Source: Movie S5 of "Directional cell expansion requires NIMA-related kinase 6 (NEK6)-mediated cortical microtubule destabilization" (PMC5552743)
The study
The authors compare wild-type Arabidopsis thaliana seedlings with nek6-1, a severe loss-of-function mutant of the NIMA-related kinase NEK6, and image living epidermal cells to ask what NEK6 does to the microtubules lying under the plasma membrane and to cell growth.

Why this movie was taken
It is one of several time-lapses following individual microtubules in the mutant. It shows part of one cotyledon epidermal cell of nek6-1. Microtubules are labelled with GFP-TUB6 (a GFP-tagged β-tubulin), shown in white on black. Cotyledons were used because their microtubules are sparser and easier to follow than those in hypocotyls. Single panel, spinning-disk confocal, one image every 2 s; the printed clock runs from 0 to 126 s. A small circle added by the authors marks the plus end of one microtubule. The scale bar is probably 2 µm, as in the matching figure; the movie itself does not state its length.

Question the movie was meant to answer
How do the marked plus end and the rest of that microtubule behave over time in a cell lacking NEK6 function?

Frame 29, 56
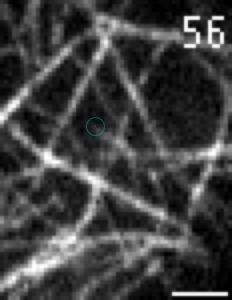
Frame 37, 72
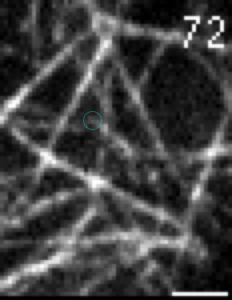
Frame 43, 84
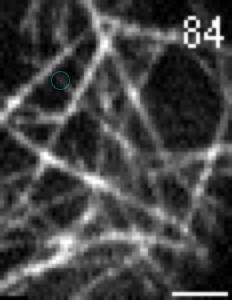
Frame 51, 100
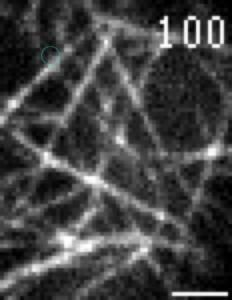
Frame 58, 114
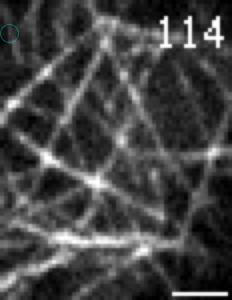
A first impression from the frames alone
After rescue the marked microtubule regrows at a different angle and does not retrace its lost path. Seen: the second track is turned toward the upper junction relative to the first, and the faint filament meets the strand about 0.3–0.4 µm closer to that junction, while the strand has not moved. Known: a microtubule anchored near its tip should regrow along the direction of its remaining lattice. Inference: the surviving end was free to pivot before regrowth, as expected from weak attachment. Growth of a different polymer from the same place is an alternative.

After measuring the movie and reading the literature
Regrown microtubule takes a different path after shrinking
In one event in one plant cell lacking the kinase NEK6, a marked microtubule that shrank and appeared to regrow crossed its neighbour about half a micrometre from its old crossing point, either because its surviving end had moved sideways or because another filament grew out from the same place.

Two tests this claim needs could not be run: proof that the regrown filament is the same polymer, and a wild-type comparison. What follows is one event in one cell.

A microtubule held to the membrane near its tip should, after shrinking and rescue, regrow roughly along its remaining lattice. The first reader noticed that the marked one did not, and inferred a surviving end free to pivot.

The path change is real. I measured the filament on lines parallel to the strand it crosses, without the authors' circle. Before loss (f19-28) it lay 79.8 px from the upper junction at 12 px from the strand; after regrowth (f39-46) it lay at 67.3 px, a shift of 0.47 µm if the bar is 2 µm. Extrapolated to the strand the shift is about 0.56 µm, and the distal stretch turned about 12°. The strand did not move and drift was at most 0.15 px. Kymographs along both paths agree.

The shift tapers to 0.07 µm about 2 µm back, as if the filament pivoted about a held region. The stub's signal moved at about f32-35, before the new tip advanced at f37-39. That favours a mobile end.

Other measurements count against it. Before loss the distal filament stayed within about 1 px for 20 s, and a brief excursion of the middle stretch at f20-22 was not shared by the distal part, so I do not count it as swinging. While the stub shifted it brightened by three quarters or more, and a second signal ran up a neighbouring near-vertical filament at f35-37, lasting until about f51. At least one unmarked polymer was therefore probably growing here at that moment. The marked front advances from the stub at an ordinary rate, but crowded, compressed images cannot show that it is the same lattice. I give pivoting of the same microtubule about 50% and another polymer about 45%.

The source paper already draws the outcome: in Fig. 3c the 48 s trace takes the lower path and the 80 and 96 s traces the higher one. Its text says detached ends move laterally and reorient. It does not compare lost and regrown paths in the passages I read. Swinging ends are also reported in wild-type cortical microtubules (PMC4715342) and in clasp-1 endoplasmic microtubules (PMC5997327).

Nothing here ties the behaviour to NEK6: detachment frequency and rescue frequency are equal in both genotypes, and five other movies, viewed as sampled frames, gave no usable rescue pair. This is a single measured case of a known kind. Tracing many rescue pairs in raw wild-type and nek6-1 data would decide it.

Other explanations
1. A different polymer grew from or along the same stub, about 45%. For: stub peak at off 42 rises from 74 (f30) to 107 (f34) to about 130 (f37-40), at off 36 from 58 to about 125. A signal spreads up the near-vertical filament at f35-37: about 45-50 before f34, 79-84 at f36-38, about 105-110 by f41-49, falling to 75-81 at f52-53. The author's circle is manual and missing at f32. Against: the marked front is continuous from the stub and advances at an ordinary rate.
2. Drift, strand movement or marker error, under 3%: drift at most 0.15 px, strand static, filament moved in marker-free profiles.
3. Guidance by the neighbouring near-vertical filament as the sole cause, about 3%.
Separate from these: even if the stub pivoted, this may be ordinary behaviour of a detached end, not specific to nek6-1. Detachment frequency is equal in both genotypes, and wild-type ends detach and swing.

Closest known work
Nearest: PMC5552743 (source, opened in passages): same microtubule, path change drawn in Fig. 3c, lateral reorientation of detached ends stated. Left as new: only the measured displacement of the regrown path against the lost one.
PMC4715342 (opened in passages): a wild-type cortical microtubule partly detaches and its growing end swings while crossing others; no lost-versus-regrown comparison in the passages read.
PMC5997327 (opened in passages): untethered endoplasmic microtubules in clasp-1 wave and 'search' as plus ends switch between growth and shortening; different microtubule class, genotype and tissue.
The CLASP paper cited as ref. 28 was not found by search and not read.

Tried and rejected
- Colour thresholds failed to find the marker and one script crashed; ring fitting replaced them, used only as a guide.
- Drift or strand motion as cause: rejected.
- 'Only the regrown part turned': rejected, since the stub signal also shifted, earlier and less.
- The f20-22 excursion as proof of swinging before catastrophe: withdrawn. It appears at off 36-42 but not at off 12-24.
- Stub peaks at f32-33 (off 36), and off 30 before f36, jump to a neighbour in a check and were not used. At off 8-12 the later path (f47-58) wanders between about 60 and 70, with one stray 90.
- Brightness cannot count polymers reliably in this compressed movie.
- Other movies: no usable pair in sampled frames. Searches gave no direct match.

